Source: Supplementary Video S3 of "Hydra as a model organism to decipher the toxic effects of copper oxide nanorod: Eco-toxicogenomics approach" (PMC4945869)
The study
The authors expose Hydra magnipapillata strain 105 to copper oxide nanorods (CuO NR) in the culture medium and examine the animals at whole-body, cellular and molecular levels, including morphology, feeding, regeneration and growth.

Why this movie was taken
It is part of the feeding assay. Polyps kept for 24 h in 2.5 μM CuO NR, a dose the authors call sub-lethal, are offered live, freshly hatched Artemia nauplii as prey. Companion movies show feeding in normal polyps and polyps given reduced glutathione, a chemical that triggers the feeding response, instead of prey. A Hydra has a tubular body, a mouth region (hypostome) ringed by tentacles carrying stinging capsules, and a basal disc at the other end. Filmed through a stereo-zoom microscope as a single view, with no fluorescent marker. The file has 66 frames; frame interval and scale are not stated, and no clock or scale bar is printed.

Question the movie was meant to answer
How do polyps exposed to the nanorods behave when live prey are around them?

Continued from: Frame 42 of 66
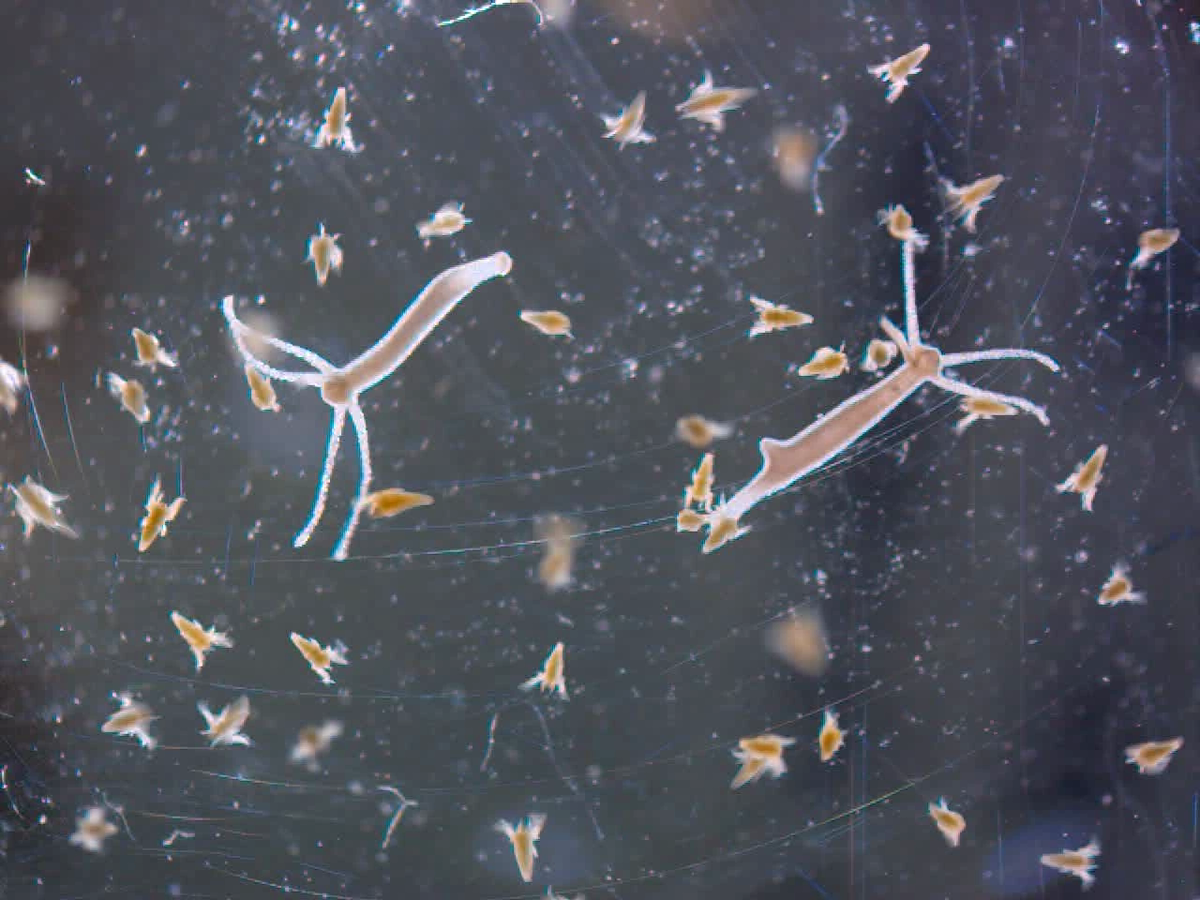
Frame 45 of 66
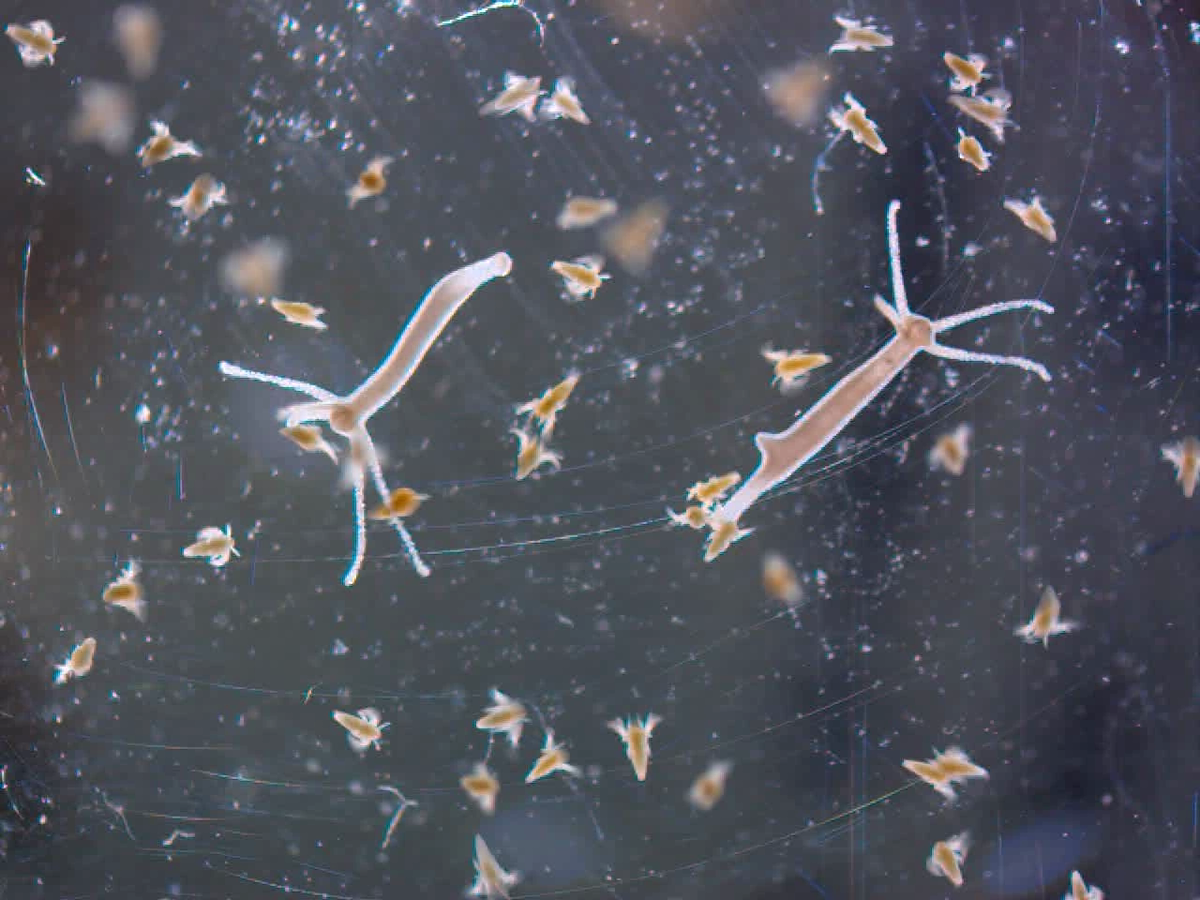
The shorter polyp now shows its clearest sign of catching prey. Between two successive frames one upper tentacle abruptly shortens into a thick, kinked stump beside the hypostome, opening the earlier loop. The nauplius that lay against that tentacle, about two larval lengths from the hypostome, is replaced by one less than a larval length away, hooked under the stump for the next frames. If it is the same larva, the tentacle has pulled its prey toward the mouth, a one-tentacle version of the first feeding movement. Fast ectodermal contraction, probably triggered by prey contact, is the likeliest cause. A second nauplius keeps its place across a lower tentacle and moves with it as it swings outward, which fits tethering by discharged stinging capsules. Some capture ability therefore probably survives, despite the many earlier losses.

The response remains local. The other tentacles stay extended, and no mouth opening or swallowing is discernible, so sensing, or signalling from one tentacle to the rest, could still be impaired. Capture may also simply be at an early stage.

The longer polyp still keeps nothing on its tentacles: nauplii overlap its upper tip, then leave it bare. At its foot, three nauplii hold much the same places, strengthening the case for adhesion there.

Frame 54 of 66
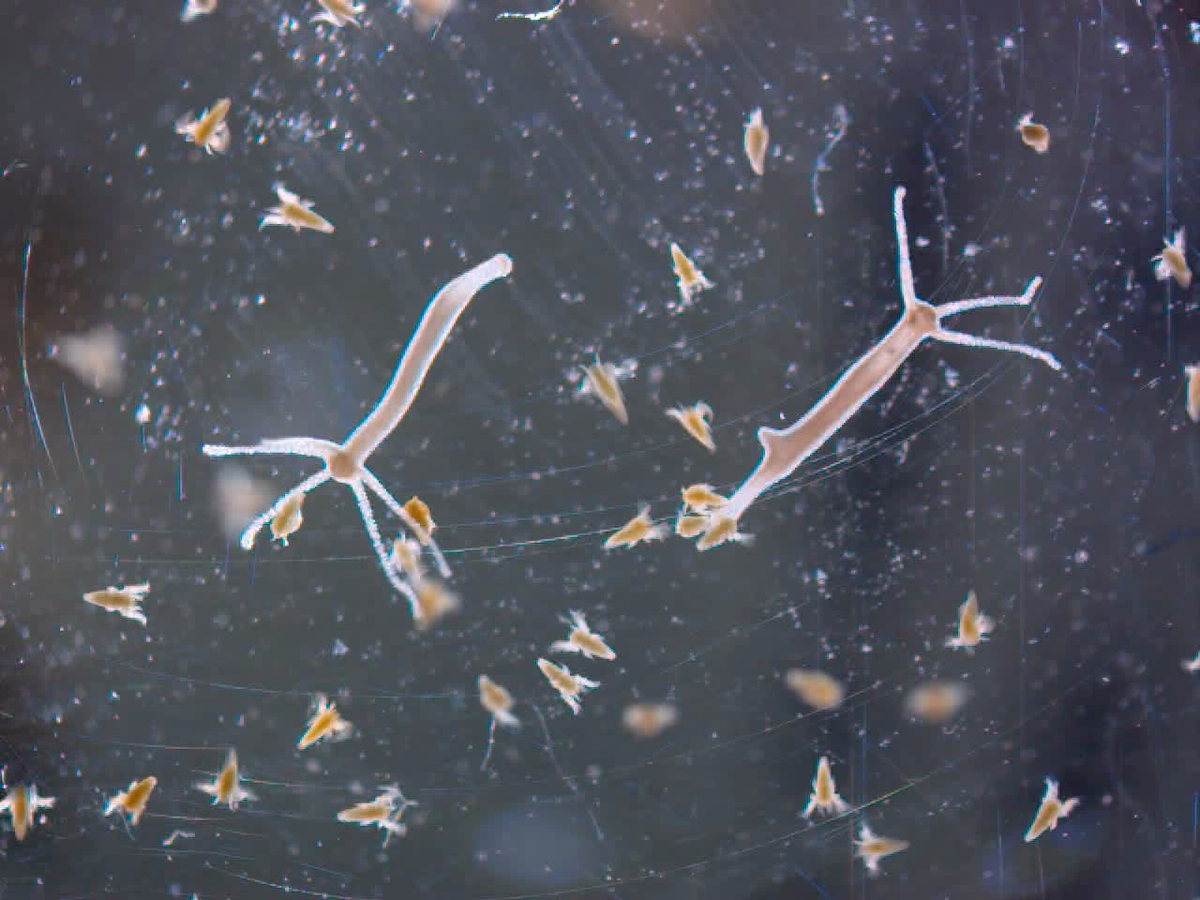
The shorter polyp now keeps prey on two tentacles but does not swallow it. The larva on its lower tentacle stays about halfway along throughout, changing orientation but coming no nearer the hypostome. It rarely spreads its appendages, unlike the free larvae, so it is probably tethered by discharged stinging capsules and at least partly paralysed.

The upper tentacle that had abruptly shortened re-extends gradually, and a nauplius stays beside it in frame after frame, turning with its appendages often spread. It starts close to the hypostome and ends well out from it. If it is one larva, the tentacle holds live prey but carries it away from the mouth again as its muscle relaxes. The other tentacles stay extended and the head keeps moving away from the fixed foot, so local contraction has not grown into a feeding response. Poor glutathione sensing or signalling between tentacles could explain this, as could too little leakage from the prey. More larvae gather around the lower pair, too recent to call captured.

The longer polyp bends one tentacle tip into a sharp hook just as a nauplius lies at the bend, probably a local response to contact. The hook points outward rather than toward the mouth and stays after the larva has gone, so nothing is held there; its foot keeps its cluster.

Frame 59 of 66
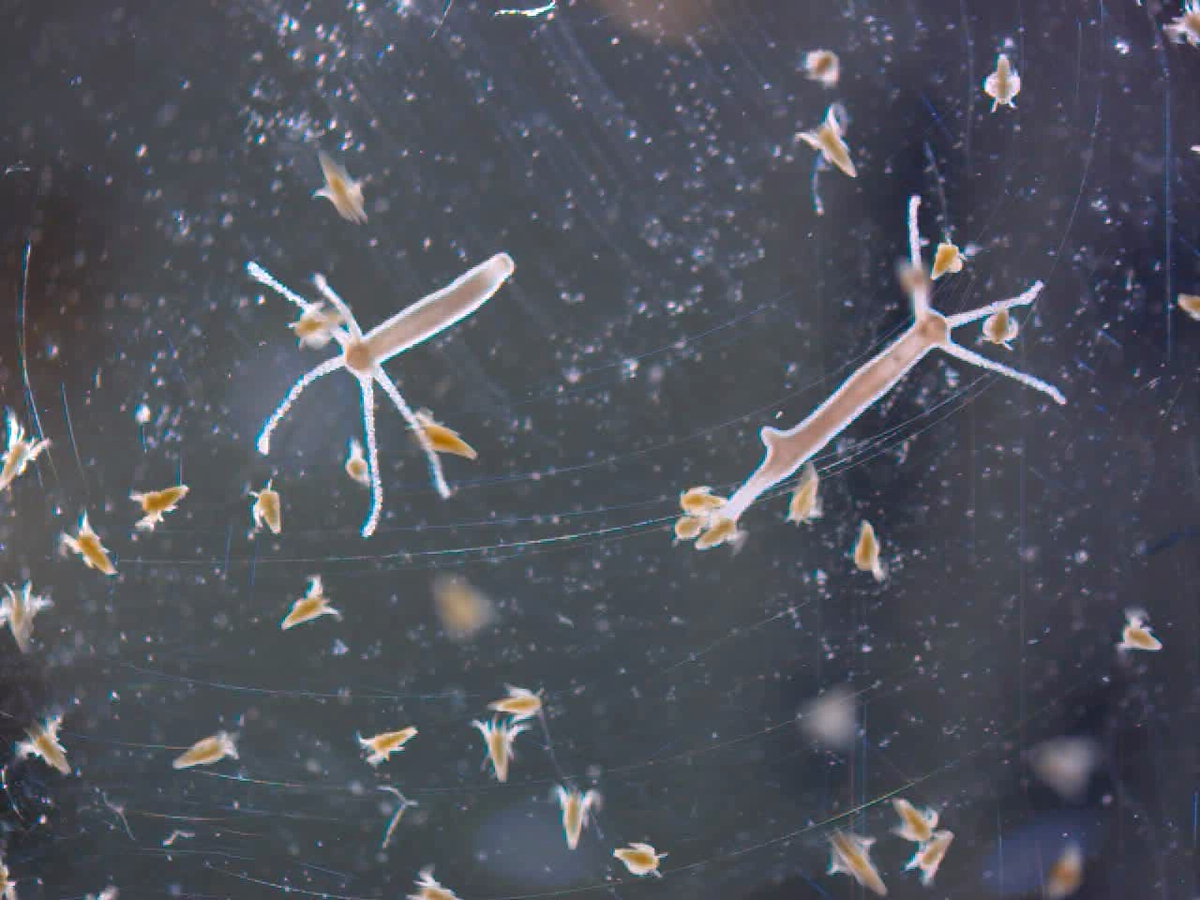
The shorter polyp breaks off its long extension with a fast whole-column contraction, which tugs on the prey beside its tentacles. Up to the penultimate frame its head keeps its distance from the fixed foot; by the last, the foot-to-head distance is nearly 40% shorter and the column plumper and straighter, so a nerve-driven ectodermal contraction is likely. It could be spontaneous or prompted by struggling prey, since healthy Hydra also contract to mechanical stimuli (PMC8324302). The upper tentacles separate rather than curling inward.

One lower tentacle's nauplius repeatedly changes orientation, then appears to travel with the tentacle as the head withdraws. If it is the same larva, this strengthens the case for tethering by stinging capsules, although it comes no nearer the mouth. The larva beside the previously shortened tentacle is apparently left behind near its old position, clear of the tip, so either its tether broke or it was never firmly held. A nauplius among the upper tentacles is too recent to judge.

The longer polyp barely changes: its hooked tip persists and larvae pass its tentacles without a feeding curl, while its foot keeps its cluster.

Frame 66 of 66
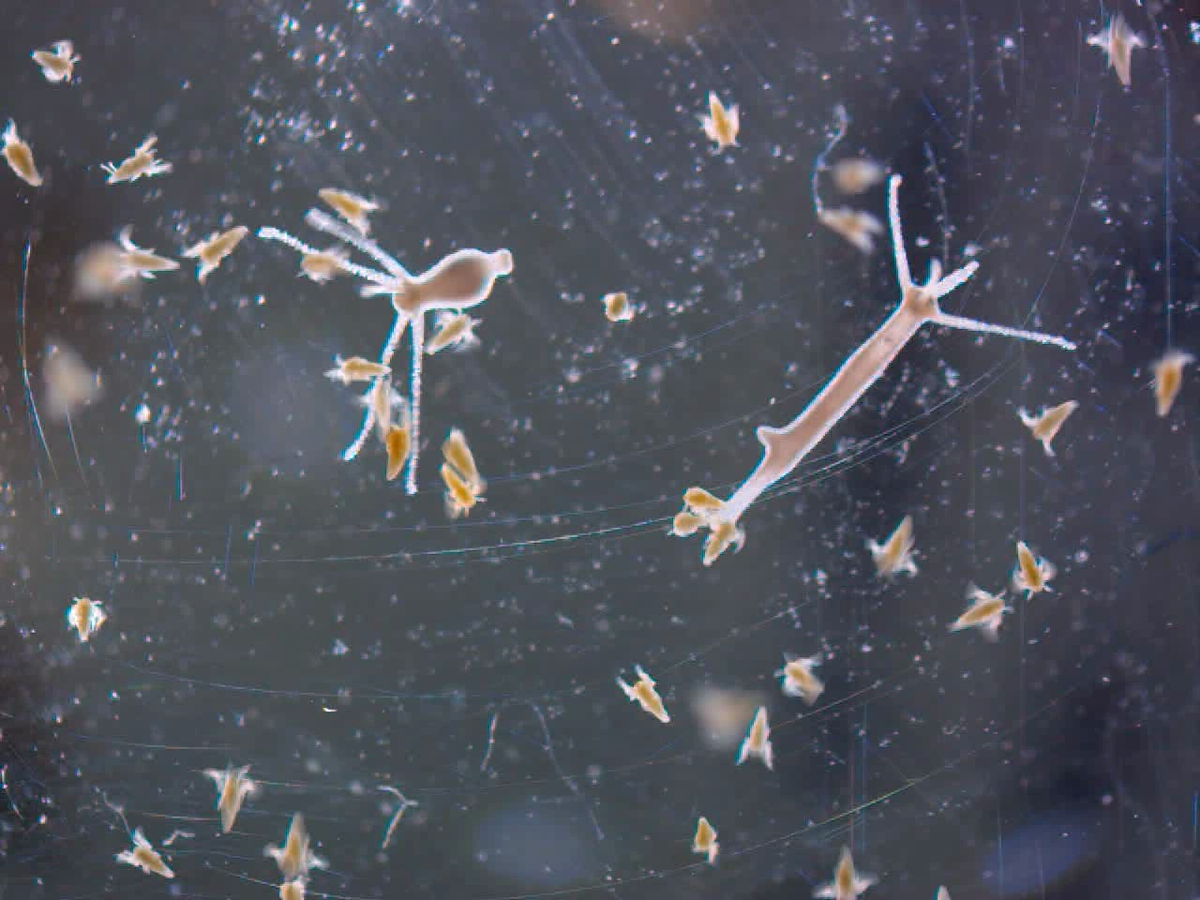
The shorter polyp contracts again while tentacles apparently hold prey, but it still does not feed. Its column keeps its length for most of the interval, then drops abruptly to about half, foot anchored, and stays plump, so a nerve-driven ectodermal burst is likely. The larva on one lower tentacle moves with that tentacle as the head withdraws, which favours tethering by stinging capsules, and another lies on the second lower tentacle. In the last frame several larvae crowd between these two tentacles, and it is no longer clear which one, if any, is still attached. A further larva, on another tentacle for a few frames, is gone after the contraction.

The longer polyp shortens its hooked tentacle to a thick stub just after a nauplius lay across it. This local contraction, probably prompted by contact, leaves no visible catch. Its foot keeps its cluster.

By the end, neither animal has visibly opened its mouth or swallowed. In the companion prey movie, both polyps load several nauplii around their mouths within a few frames of delivery. The exposed pair can move and probably catch an occasional larva, so both capture and the coordinated response that should follow look weak. Two animals per movie cannot prove copper is the cause.

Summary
Hydra feeds through a chain: stinging cells on the tentacles tether and wound prey, leaking glutathione signals food, and nerves and epithelial muscle curl the tentacles inward and open the mouth. Here the early steps work rarely and the later ones appear only in fragments. At frame 1 both exposed polyps rest with tentacles pointing away from the mouth. Nauplii arrive at frame 4 and are topped up by frame 14; both feet stay anchored throughout. Through about frame 40, larvae overlap the tentacles repeatedly but leave. Muscle keeps working: the shorter polyp contracts by frame 3 and again by frame 22, extends about fivefold over frames 22–58, then contracts abruptly at frames 59 and 64. From frame 41, a larva apparently stays about halfway along one of its lower tentacles until at least frame 65, moving with it, which suggests tethering. At frame 43 one upper tentacle abruptly shortens, apparently drawing a larva close to the hypostome, then re-extends by frame 54 with a larva still beside it. The longer polyp keeps no visible tentacle catch, but hooks a tentacle tip at frame 53 and shortens that tentacle at frame 63, each time with a larva touching it then or just before. Neither animal visibly swallows prey.

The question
Exposed polyps surrounded by live prey stay mobile but catch little and show no coordinated feeding. Frames 14–40 show plentiful prey with no lasting tentacle catch. Frames 41–65 show probable capture by the shorter polyp, so stinging is probably not abolished. One tentacle brings prey near the mouth, but the others do not join in and no mouth opening is discernible. In the companion prey movie, apparently of normal polyps, nauplii are on the tentacles within a frame or two of delivery and several are gathered at both mouths about five to eight frames after it. The contrast supports an effect of exposure, at the capture step as well as after it. Overlap at different depths, unknown frame intervals and only two animals per movie limit the reading, and the control's tentacles are also longer.

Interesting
First, nauplii accumulate at the longer polyp's foot (one from frame 6; three holding much the same places in frames 45–66). I am sure of the clustering but not of the cause. A nauplius also lodges on a feeding polyp's foot in the companion prey movie, in the same antennae-inward posture, so lodging itself is not specific to copper; only the larger number might be. Basal glue (PMC5080974) or stinging capsules could hold them. Counts on many exposed and unexposed feet, with mucus staining, would test this.

Second, tentacles respond singly without recruiting the others (frames 43, 53 and 63). Prey sensing or signalling between tentacles may be weakened; this is tentative, since so few larvae were caught that too little glutathione may have leaked. In healthy Hydra, added glutathione alone brings the tentacles to the mouth and curls them within minutes (PMC4212090). Adding it to exposed polyps would test the response downstream of prey wounding, and calcium imaging of nerves would show where signals stop.

Third, the shorter polyp contracts abruptly after carrying prey (frames 59 and 64). Struggling prey may trigger this, since mechanical stimuli make Hydra contract (PMC8324302), or it may be the spontaneous rhythm already present before prey arrived; I cannot tell. Comparing contraction rates with and without prey, in exposed and control polyps, would separate these.

